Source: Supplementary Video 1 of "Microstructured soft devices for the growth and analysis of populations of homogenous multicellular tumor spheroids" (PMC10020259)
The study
The authors make microwell inserts for standard multi-well plates by casting soft materials (PDMS, a silicone elastomer, or agarose) on 3D-printed molds, and use them to culture and image human cancer and other cell lines in 3D, including during drug treatment.

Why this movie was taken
It follows the early period of culture in one device. HCT116 human colorectal cancer cells were seeded at 50 cells per microwell and filmed automatically from immediately after seeding for 24 h with a CytoSMART Omni imager. The greyscale images show no fluorescent marker, and no drug treatment is mentioned. One field holds about 50 round microwells in a hexagonal array, with the cells lying in the wells; the mold cones are 0.5 mm wide at the base, 0.35 mm high and 0.15 mm apart. The insert is probably PDMS, but this is not stated for the movie. The frame interval is not given, and no clock or scale bar is visible in the two frames checked; many frames of the file are repeats.

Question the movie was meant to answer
What do the cells in each microwell do during the first 24 h after seeding, and how does this compare between wells?

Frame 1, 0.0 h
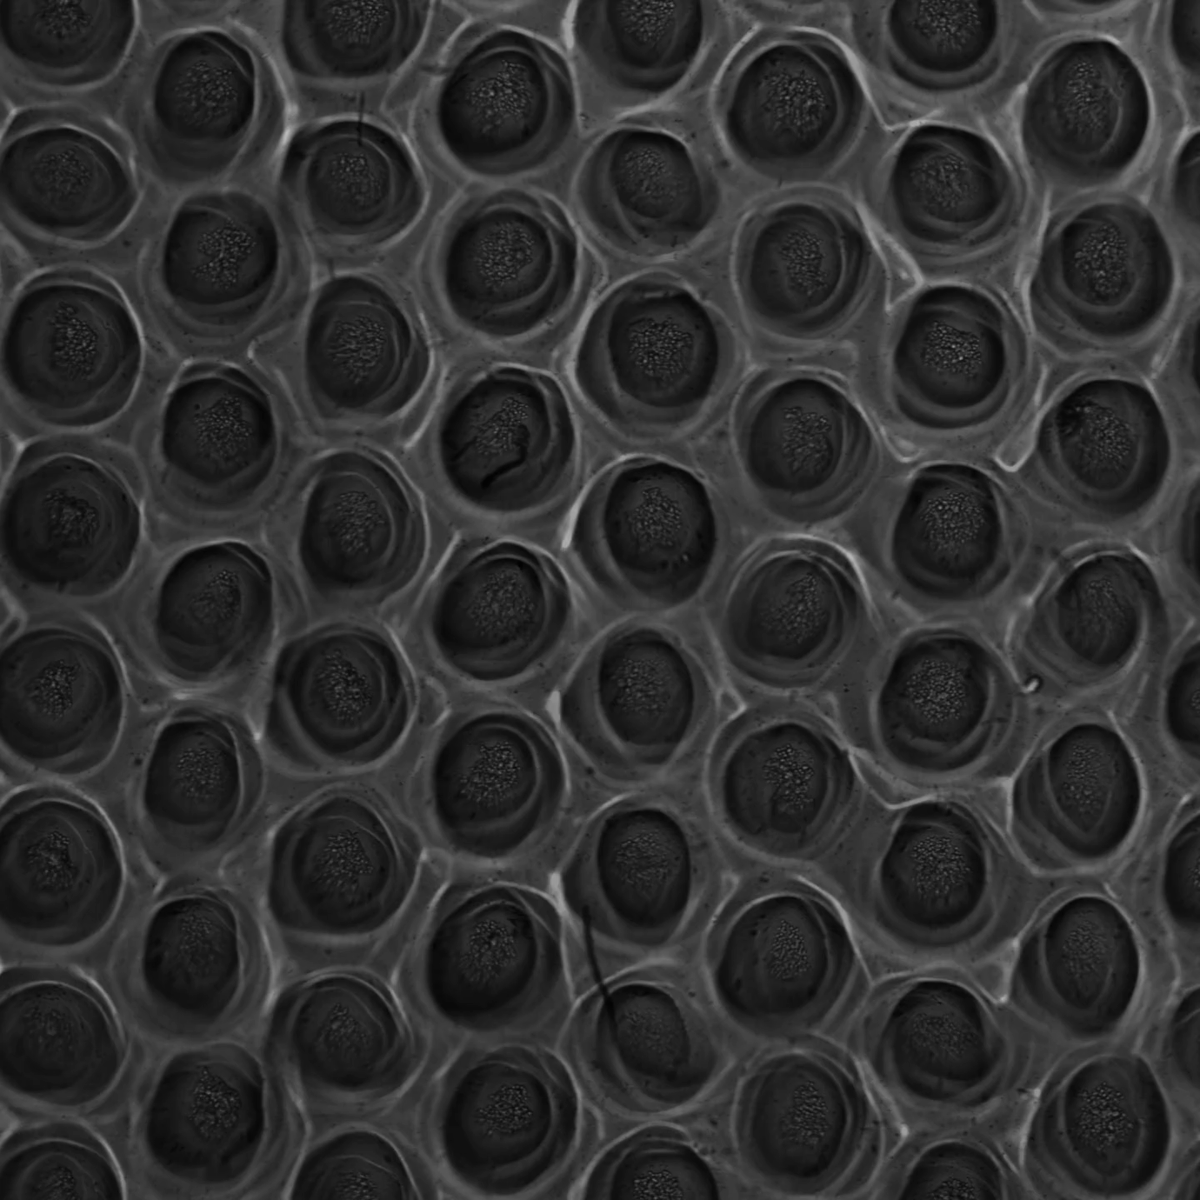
Each microwell holds a small population of HCT116 cells, an epithelial colorectal cancer line, confined by soft walls that leave neighbouring cells as the most available partners. If the surface resists attachment, as such inserts are meant to, cells that gravity has gathered at the bottom should bind one another instead. In other cell lines, spheroids form by aggregation and then compaction, both of which need cadherin contacts and actin (PMC6361217). In HCT116 the key cadherin appears to be P-cadherin: knocking it or α-catenin down stops spheroids forming, whereas knocking down E-cadherin does not (PMC5773514). The line also divides roughly once a day, so growth could overlap with compaction. The film asks whether and when compaction happens, and how uniformly across about 50 parallel wells.

At this moment most cells have reached the well floors but have not visibly built a tissue. In essentially every well, dozens of them lie as a granular patch near the bottom, each still resolvable as a small rounded grain because its edge refracts light; a cohesive spheroid would hide those boundaries behind a smoother outline. The patches probably reflect sedimentation down the sloping walls rather than adhesion. Few cells seem stranded on the ridges, so loading looks fairly even, yet some patches are round and others elongated or indented, giving the wells different starting geometries. Whether neighbours already adhere cannot be judged from one frame.

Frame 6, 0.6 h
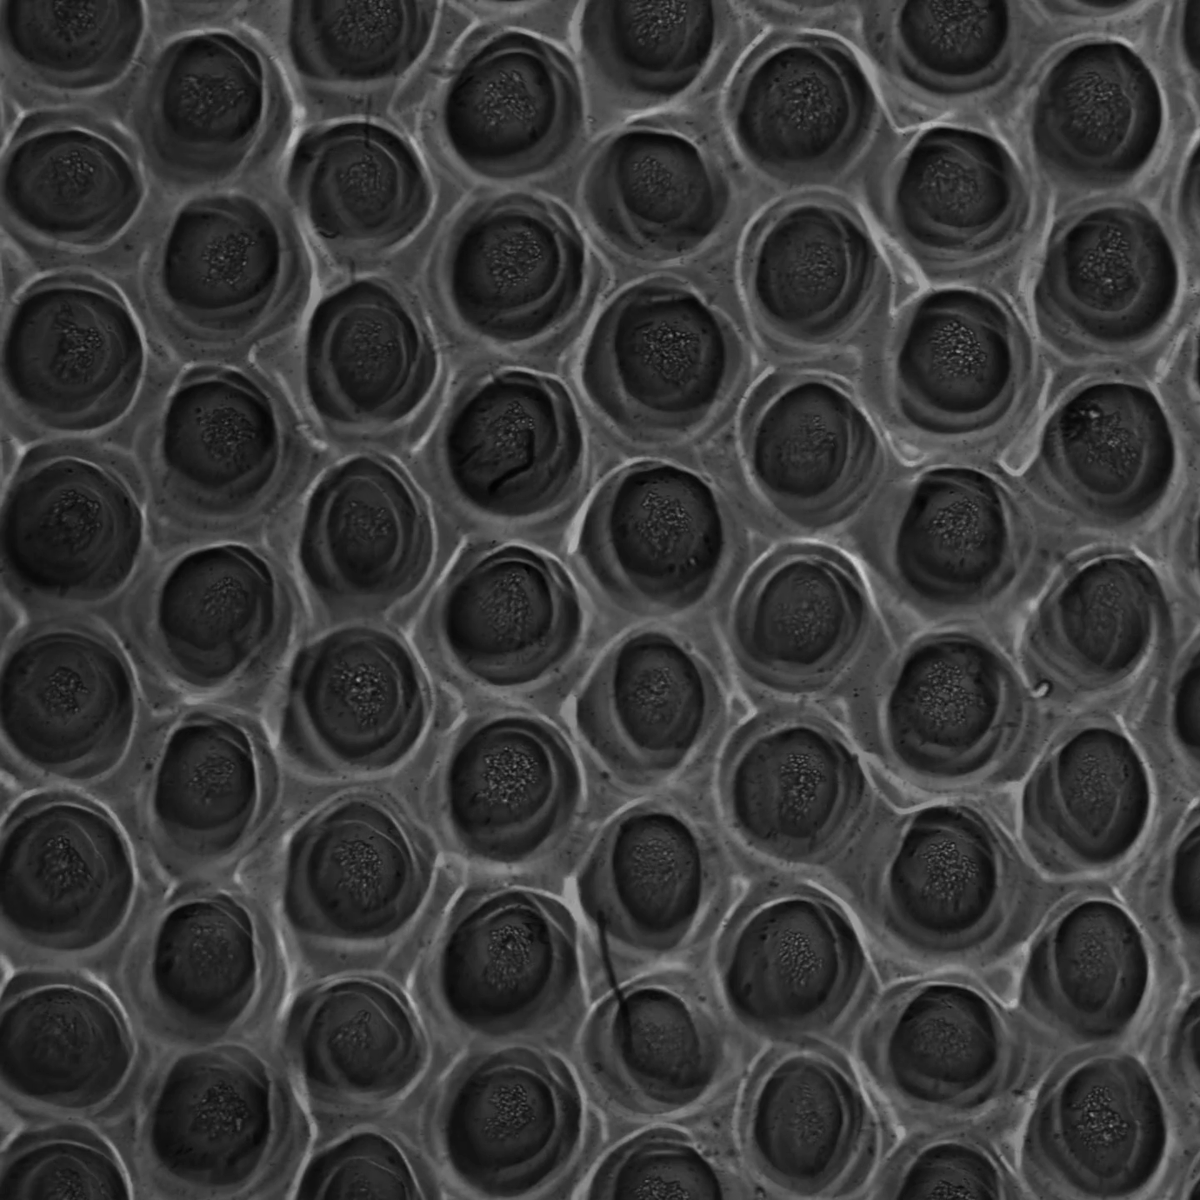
The HCT116 cells are gathering into tighter groups but have not yet fused into cohesive tissue. In more than half of the 22 clearest wells the patch has drawn in, typically by under a tenth of its footprint, and only one has clearly spread: its sparse fringe has thinned, and grains sit closer together with a ragged outline and small gaps. The change is modest and uneven, with some patches contracting noticeably while others keep much of their original spread and shape. Individual cells remain resolvable everywhere, so no compacted spheroid has formed.

Half an hour is too short for growth to matter, and division would not shrink a patch. Rounded cells are probably still rolling down the curved floor, while neighbours that touch begin to stick through early cadherin contacts; the irregular edges would fit such patchy adhesion, but junctions are not visible here. The first image is darker than this one, and focus and contrast also shift, which could exaggerate the tightening.

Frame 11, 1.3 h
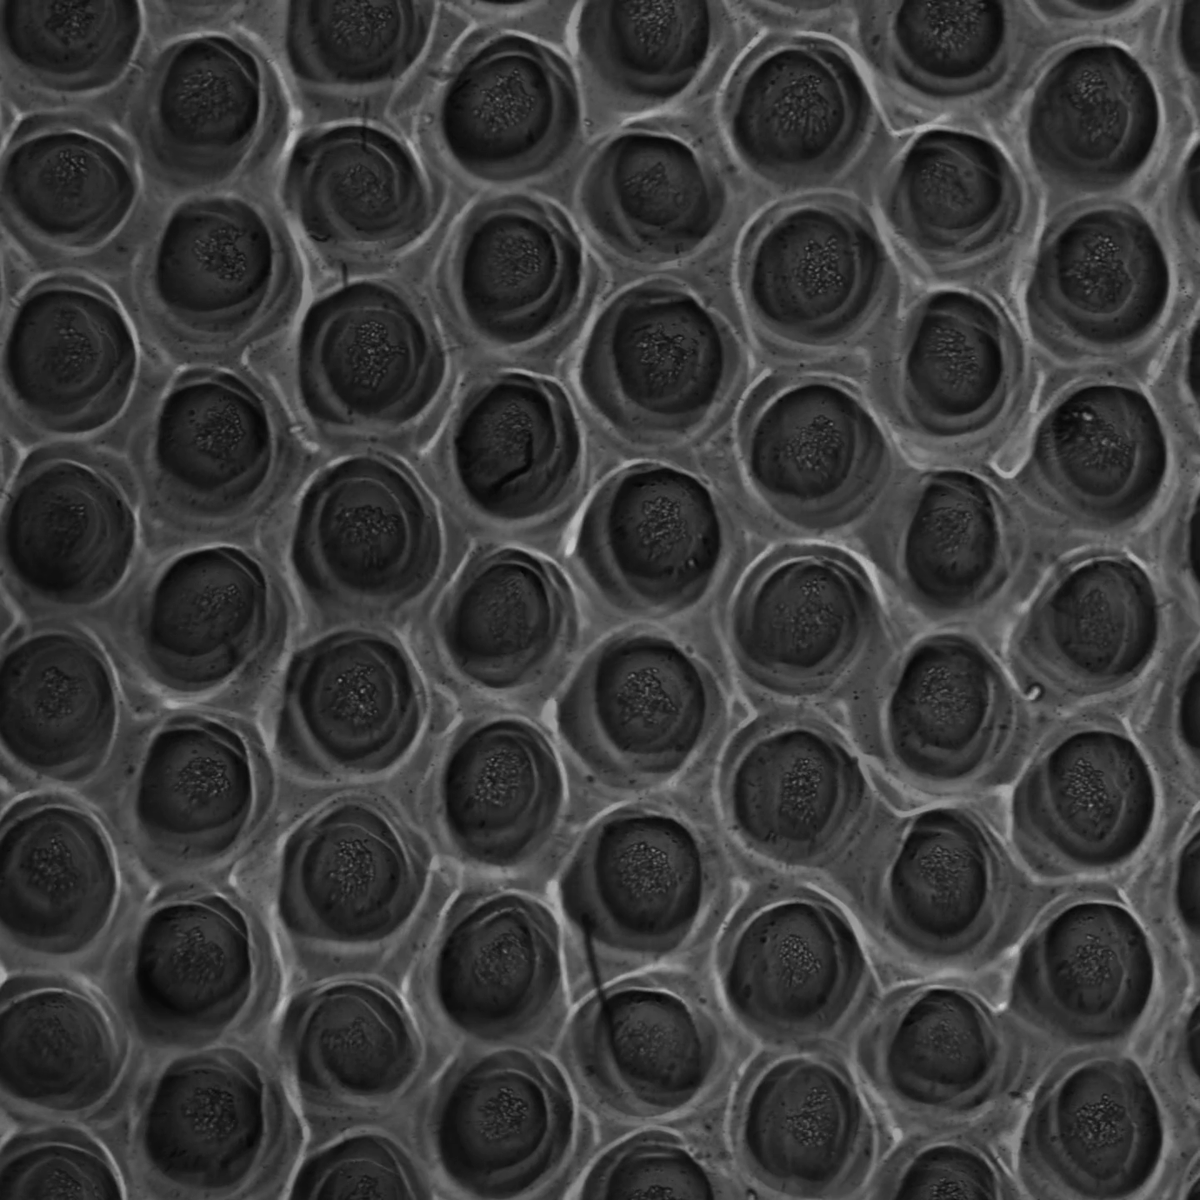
The HCT116 cells remain in a loose, pre-compaction state. Nearly every well still holds a ragged patch of individually resolvable cells, with no smooth common outline. More patches look tighter than broader, but several are unchanged or spread out, so inward movement is not yet consistent across the array. The apparent outlines of the rigid wells change too, and patches sharpen or fade from well to well, so shifts in alignment and focus could account for much of what differs between neighbours.

What this suggests is that most sedimentation is over and that active pulling has yet to dominate. Cells freshly detached for seeding probably need time to restore surface cadherins, if an enzyme was used, and to link new contacts to actomyosin. Weak early adhesion could already be holding neighbours together, but unlabelled images cannot distinguish that from cells simply resting side by side.

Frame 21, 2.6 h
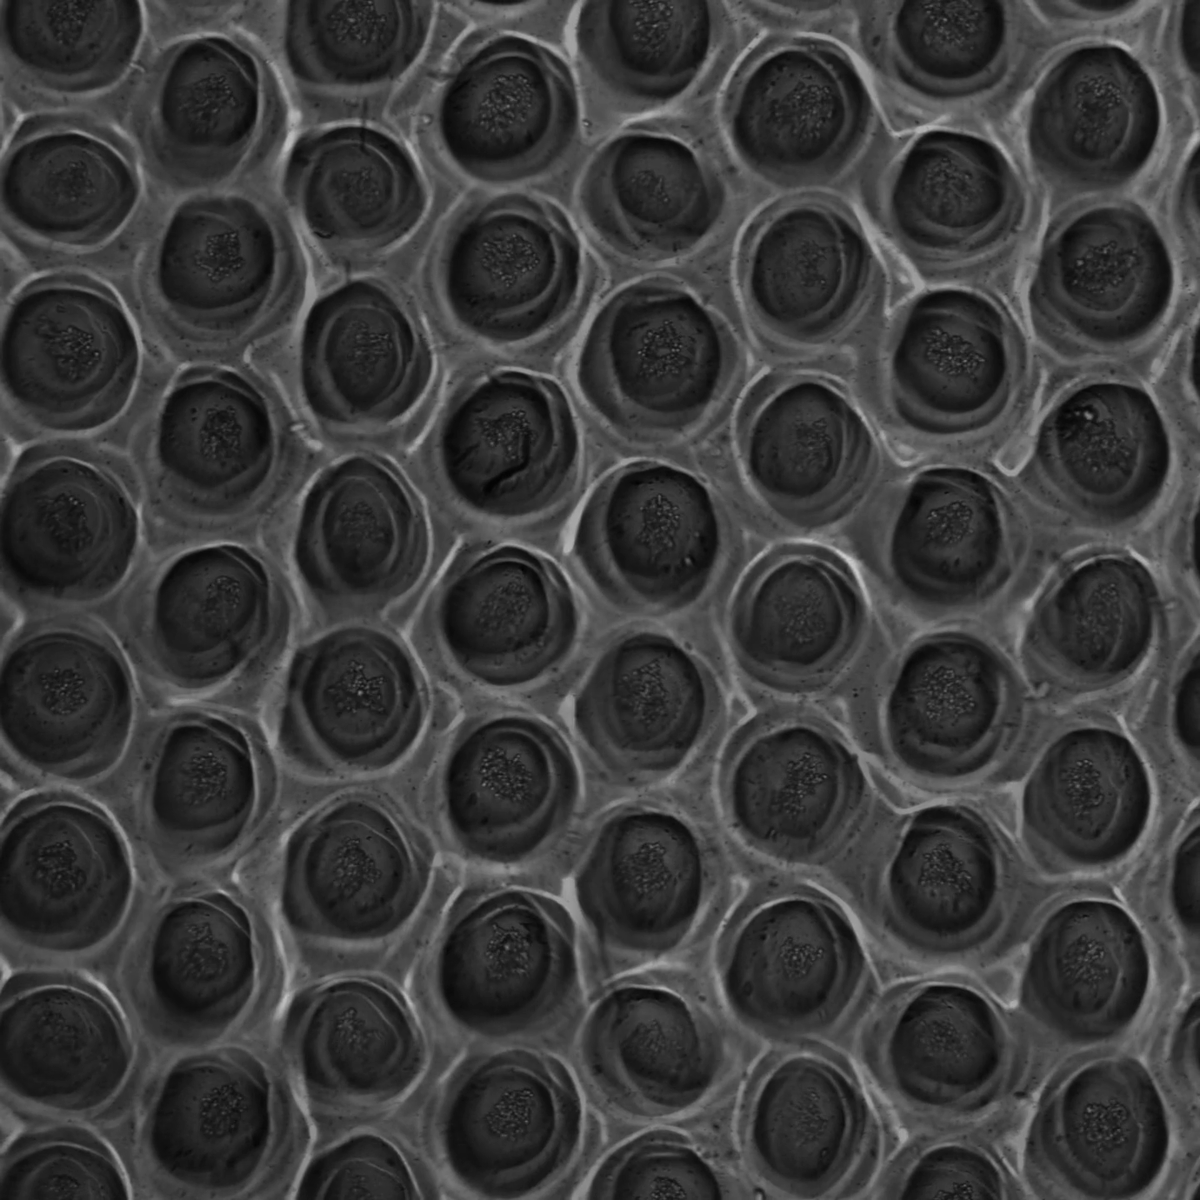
The HCT116 cells are still a loose population after 2.6 h, but within the patches they seem to be changing neighbours rather than lying still. In one central well, a ragged patch becomes a rough ring of cells around a small gap, and the patch in a well nearby turns from a gapped cluster into a longer one. Other patches keep nearly the same outline, and the array shows no consistent shrinkage over this interval. The grains have lost some of their bright refraction since 0.6 h, even in wells whose outlines hold steady, so part of the fading could mean cells flattening against neighbours or the floor; where wall outlines shift, it is probably optical.

Such local reshuffling would fit cells that protrude, touch and form small adherent groups, opening gaps where they pull toward one neighbour and away from another. Passive jostling of barely attached cells could look similar. Either way, contacts have not yet produced the patch-wide tension needed for compaction: grains remain distinct and edges ragged.

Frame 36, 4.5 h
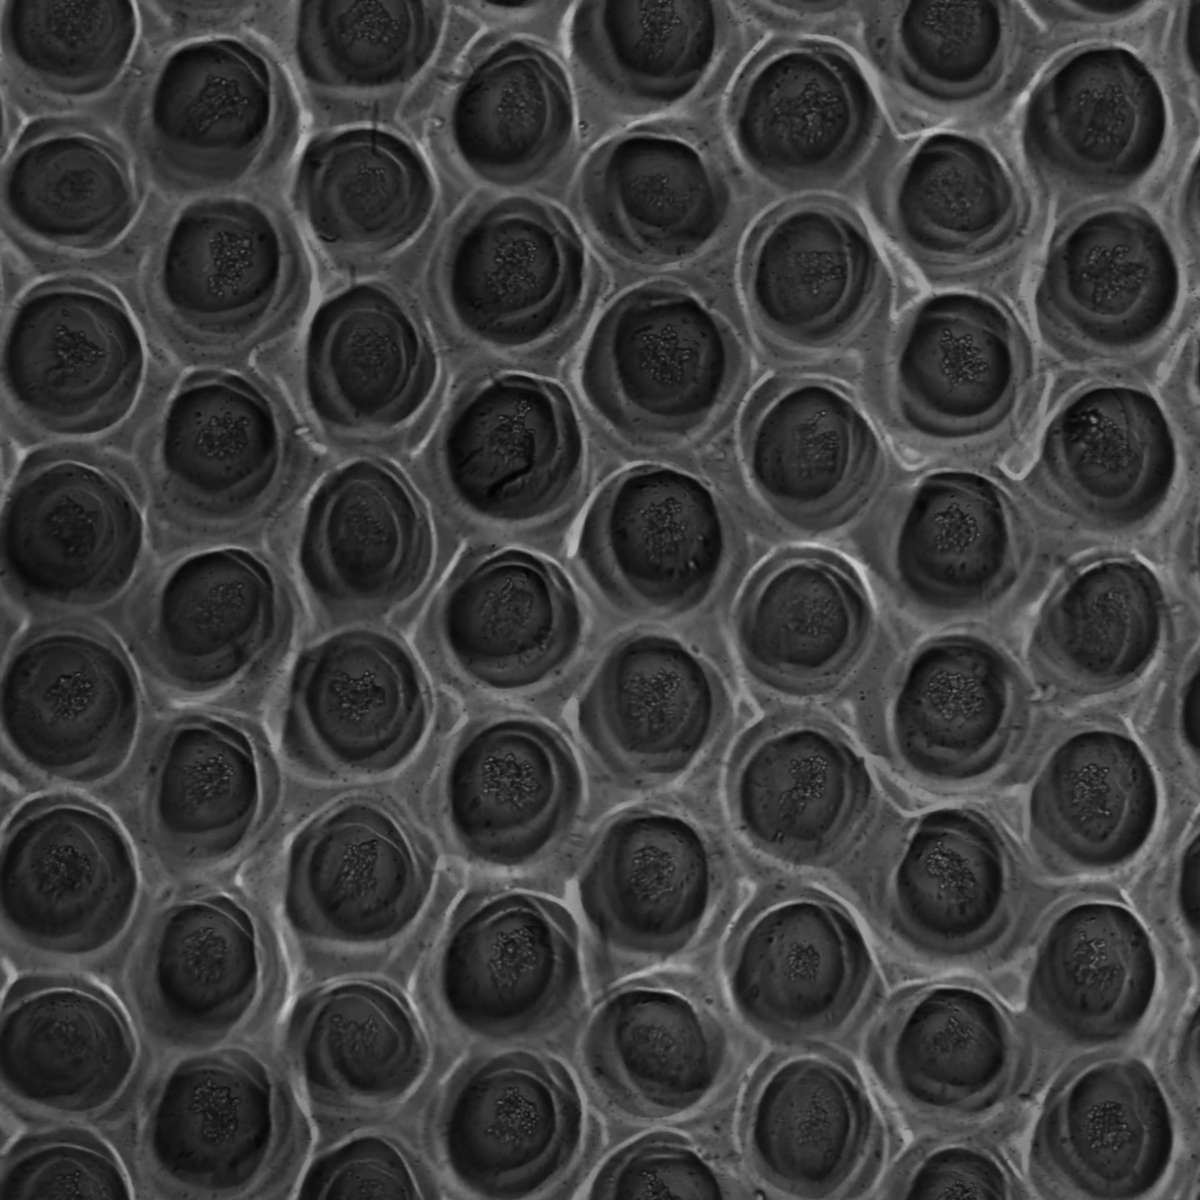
The HCT116 cells are still reorganising locally, well by well, without a common move toward compaction. In one well, a blocky patch sends cells out along one side by about 3.2 h and stays elongated to 4.5 h, so this looks like real rearrangement rather than flicker. In the well crossed by a dark line, a short string of cells now projects from the main group, while a few patches elsewhere look smaller and denser. The ring around a gap noted at 2.6 h has become an irregular cluster, so it was a passing arrangement.

Shifts of a few cell diameters over two hours could come from crawling, from tugging by newly adherent neighbours, or from weakly held cells sliding passively. Groups that keep their shape between frames hint at growing cohesion, probably through early cadherin contacts. Grains remain distinct and borders ragged, so any actomyosin tension has not yet rounded the patches.

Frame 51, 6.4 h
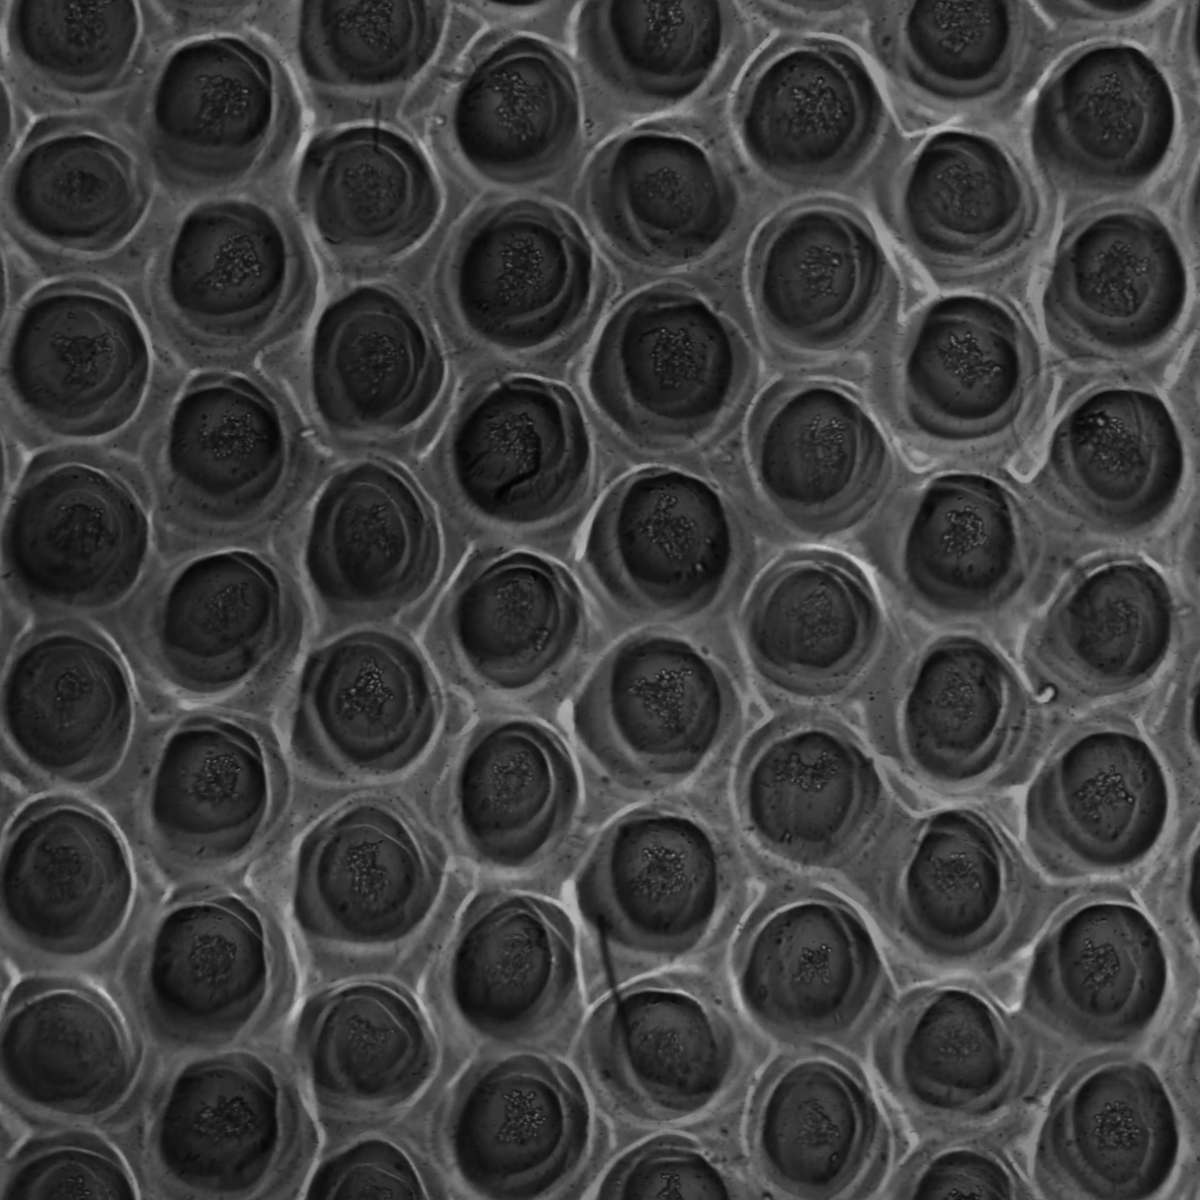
The HCT116 cells are still remodelling within their wells, and more patches draw in than spread, though some break into arms and subgroups. One patch that was broad and blocky at 4.5 h has stayed narrower since 5.1 h, and the short string in the well with the dark line no longer projects clearly, so those cells have probably rejoined the main group. Elsewhere a diagonal patch has become a crosswise band lying off-centre toward one side of its well, and a fairly compact patch has become branched.

This mix is what weak, uneven adhesion could produce: cells pull in the neighbours they touch and leave gaps where contacts are missing. New cadherin contacts and cell protrusions are the likely drivers, though sliding remains possible. Apparent well outlines also change, so modest narrowing in any one well may be optical. Individual cells remain visible and edges ragged, so no well has rounded into a compact aggregate.

